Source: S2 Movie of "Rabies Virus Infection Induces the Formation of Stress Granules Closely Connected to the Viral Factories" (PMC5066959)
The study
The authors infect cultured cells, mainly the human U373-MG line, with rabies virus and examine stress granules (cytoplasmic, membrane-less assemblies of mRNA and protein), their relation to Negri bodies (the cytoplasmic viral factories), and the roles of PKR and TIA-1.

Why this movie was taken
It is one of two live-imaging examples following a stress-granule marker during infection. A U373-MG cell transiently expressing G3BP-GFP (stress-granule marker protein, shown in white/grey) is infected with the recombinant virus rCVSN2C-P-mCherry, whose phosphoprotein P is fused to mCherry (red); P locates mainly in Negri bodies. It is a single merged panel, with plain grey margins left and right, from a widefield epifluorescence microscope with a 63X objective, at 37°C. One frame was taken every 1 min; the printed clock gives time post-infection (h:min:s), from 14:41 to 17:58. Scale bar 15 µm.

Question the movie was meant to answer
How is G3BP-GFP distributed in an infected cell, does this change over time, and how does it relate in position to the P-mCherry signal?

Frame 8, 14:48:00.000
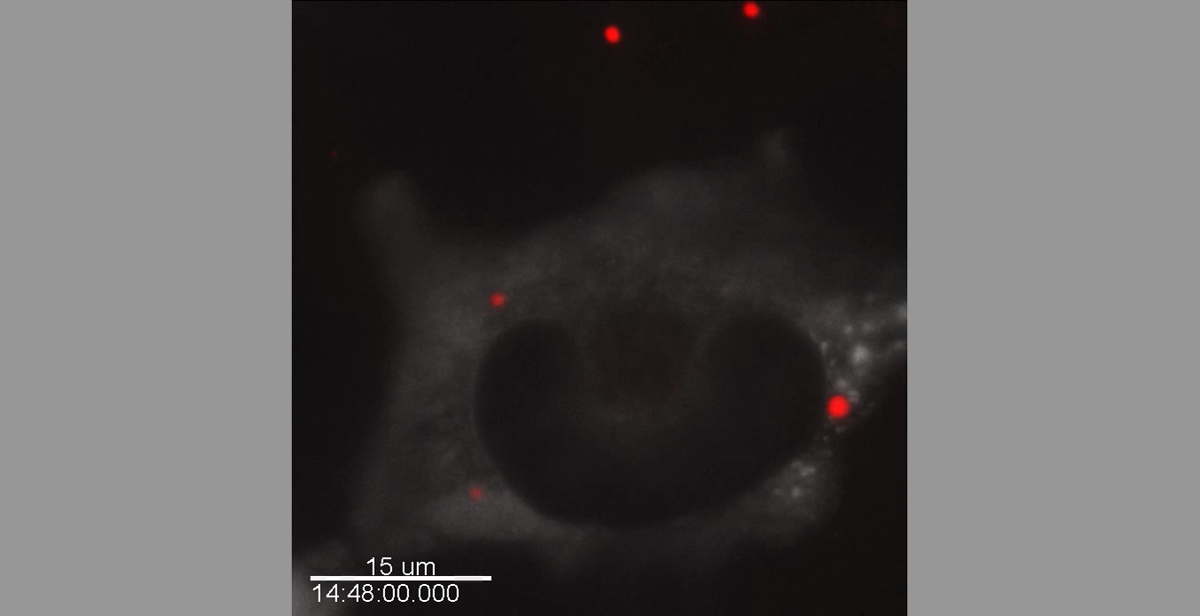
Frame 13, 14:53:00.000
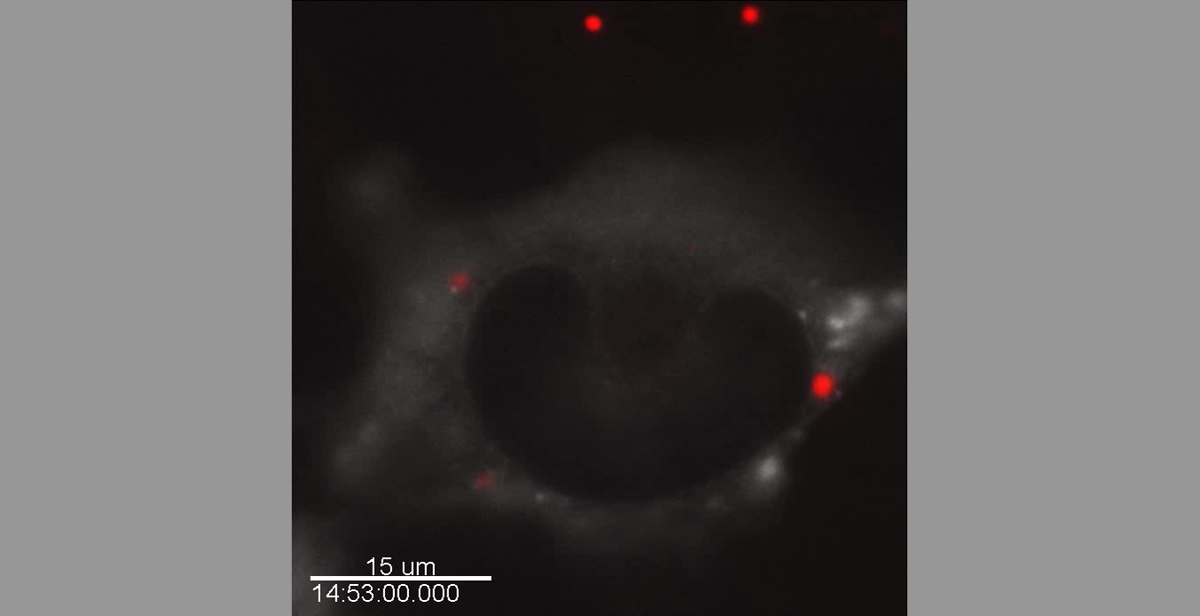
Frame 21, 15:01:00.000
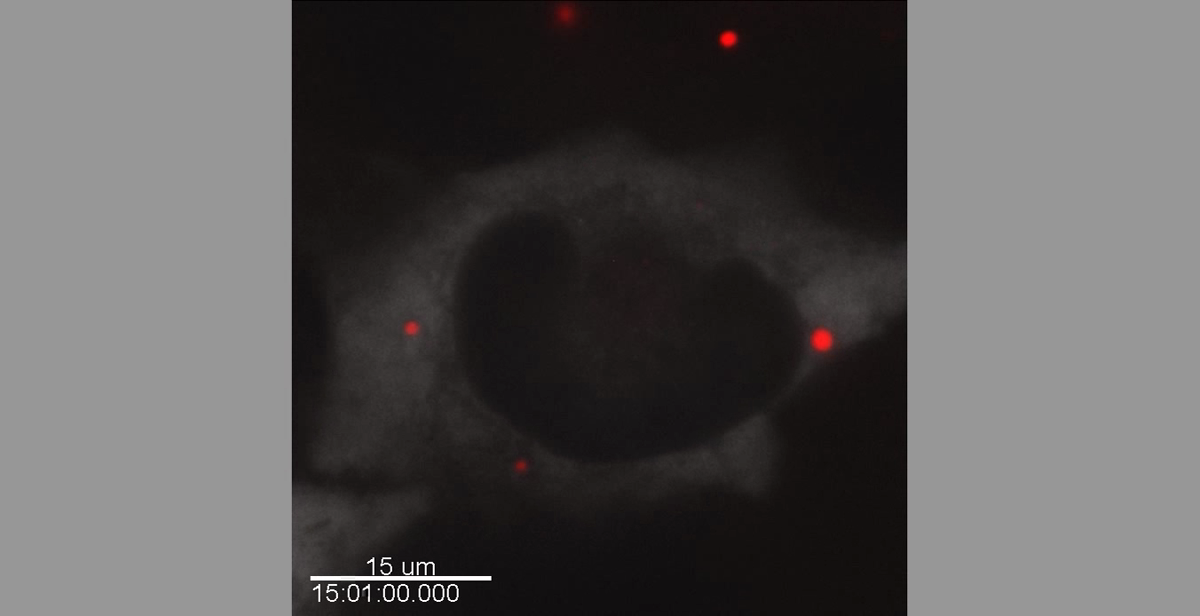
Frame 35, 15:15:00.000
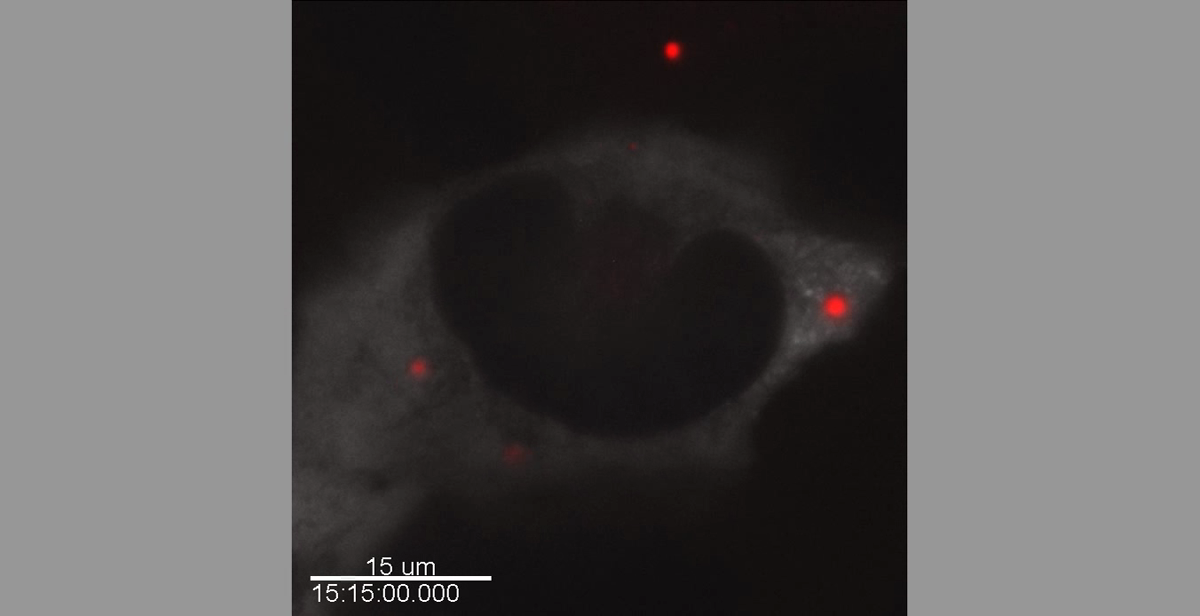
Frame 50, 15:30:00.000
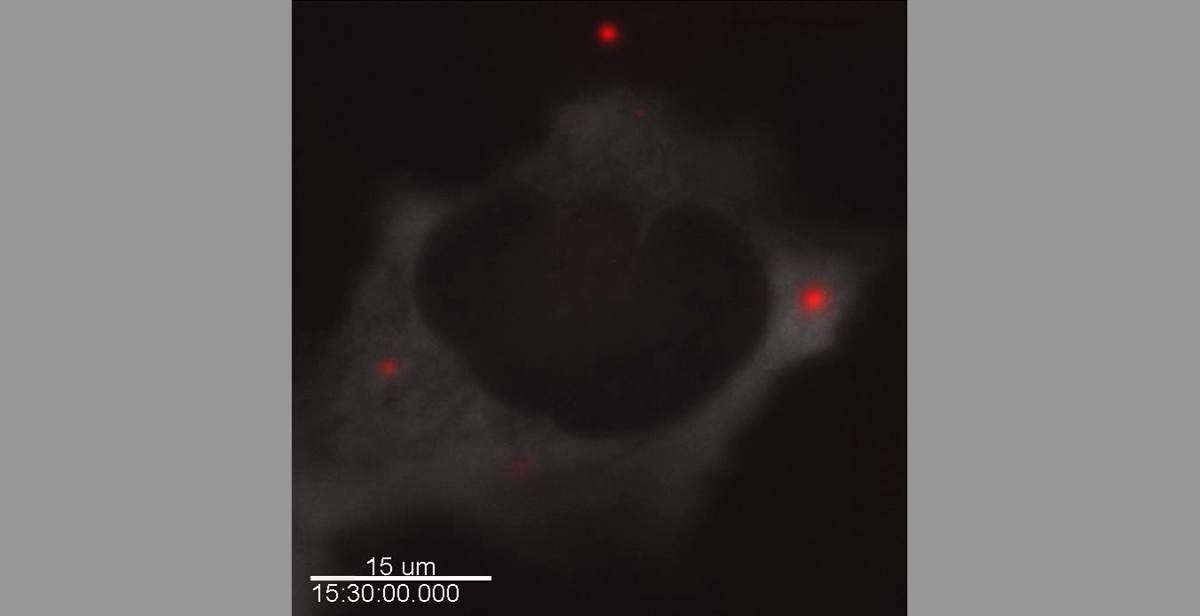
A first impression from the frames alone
All three rounds begin in the same corner of the cell, although clearance is nearly synchronous. Frames: the first foci of every round (14:47, about 15:15, 15:32) appear around the largest Negri body. The far side lags by minutes, about 3 min in round 2. In round 2 both sides then clear over the same few minutes. The Negri body had moved off the nuclear edge before round 2, yet its corner still led. Inference: assembly may have a spatial trigger, such as local viral RNA, PKR or a privileged nucleation site left by earlier granules, while disassembly may be governed by a cell-wide signal. The smaller factories do not lead, so size or output might matter. A local difference in mRNA, thickness or crowding is an alternative.

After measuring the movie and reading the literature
Stress granules restart beside the largest virus factory
In one rabies-infected cell, all three rounds of stress granules began in the corner holding the biggest viral factory, one to a few minutes before the far side, but the only other granule-forming cell filmed made them almost everywhere at once.

The cause proposed for this pattern could not be tested: the movie carries no marker of PKR, viral RNA or translation, and the one other movie does not show the pattern. What is seen is narrower. In one rabies-infected cell, 3 of 3 rounds of stress granules began in the corner holding the largest Negri body, the viral factory. Counting both movies, that is 1 of 2 granule-forming cells.
At 14:47 granular texture within 6 um of that body doubles while cytoplasm beyond 12 um is unchanged. At 15:15 the corner rises again while the far side, near focus, is still smooth; the far side follows within three minutes, though defocus on that side at frames 36-37 means the lag could be as short as one. At 15:32 the corner leads a third time, and granules then appear along the lower cytoplasm, with the far side about 2-4 minutes later and in focus. The first-round lag is uncertain because of a refocus.
Clearance is close to common in rounds 1 and 2. In round 3 signal falls everywhere over the same window, yet the large corner cluster outlasts far foci by about 4-5 minutes.
Several measurements speak against a simple factory-centred wave. Upper cytoplasm next to the factory is among the last to respond. The farthest radial bin read high early in round 3, on a partly blurred baseline. The corner was slightly brighter in rounds 1 and 3. In the other movie, granules arise over most of the cell within about a minute; a faint early rise by the factory is matched by the farthest bin.
The source paper says transient granules form in the vicinity of Negri bodies, and its Fig 4B shows this cell, but 7-minute steps hide the order. Its Discussion says granules first form throughout the cytoplasm.
The nearest known result is PMC9388085. After transfection of double-stranded RNA, granules start beside a peripheral PKR focus and spread, whereas central foci give simultaneous onset, and some cells go through repeated rounds. Since rabies granules need PKR, local PKR activation is my best guess here, a little under even odds; an interior factory might explain the other movie, but that is one cell fitted afterwards. The corner's own shape or contents is the main rival, and three rounds in one cell cannot separate the two. Size of the factory is likewise untested. What is left as new is a viral instance in which one lasting factory sits in the leading corner of three successive rounds. The authors' other eight filmed cells would be the first test.

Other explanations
(1) The corner itself (shape, thickness, crowding, mRNA), with the NB there by chance: about 30%. For: foci fill the corner to about 10 um rather than ringing the NB; one-sided spread; corner slightly brighter in rounds 1 and 3. Against: NB and cell shape shifted between rounds yet the corner led; in round 2 brightness was nearly matched by the late far side. Seen in 3 of 3 rounds either way, so the count does not separate it from the best explanation.
(2) Seed memory from earlier granules: about 10%. For: same corner each time. Against: cannot explain round 1; no residual foci resolved between rounds. Not tested.
(3) Focus or detection limit: about 8% as the full explanation. For: refocus at frames 16 and 51, left side defocused at 36-37. Against: at frames 35 and 54 the left NBs are near or in focus and far cytoplasm is still smooth.
(4) Another local source (contact, transfection, G3BP-GFP overexpression): about 7%, untested.

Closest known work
NEAREST: PMC9388085 (opened). Poly(I:C)-transfected A549 cells: first granules form next to a peripheral PKR/dsRNA focus and then spread; central foci give simultaneous granules; some cells repeat the cycle with a new focus. Left as new here: the same kind of local start in a virus-infected cell, with one persistent viral factory in the leading corner of 3 of 3 rounds in one cell. Not shown here: PKR or RNA.
PMC5066959 (source, opened): vicinity and cycles reported; order not.
PMC5498545 (opened by keyword): live NB-granule contact without mixing; no onset order in passages seen.
PMC4749238 (opened by keyword): Newcastle disease virus RNA passes from replication complexes to antiviral granules; no live spatial order in the passage returned.
PMC13497286 (opened by keyword): live granule timing in two other virus infections; no spatial order in passages returned.

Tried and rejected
Counting bright foci by distance left 5-26 background counts per frame; replaced by normalised texture in an eroded mask. Integrated excess was too noisy for far onset in rounds 1-2. The S1 jump at frame 216 is a focus change, not a new round. Focus as the whole cause: disfavoured by frames 35 and 54, but it limits the lag in rounds 1 and 2. I withdrew the statement of my first draft that the far side was well resolved at frame 36. No p-value for the repeated corner: rounds share one cell. No randomised-position control was run. Searches on granule waves and memory found nothing closer; one search for the rival PKR-cluster paper was refused.

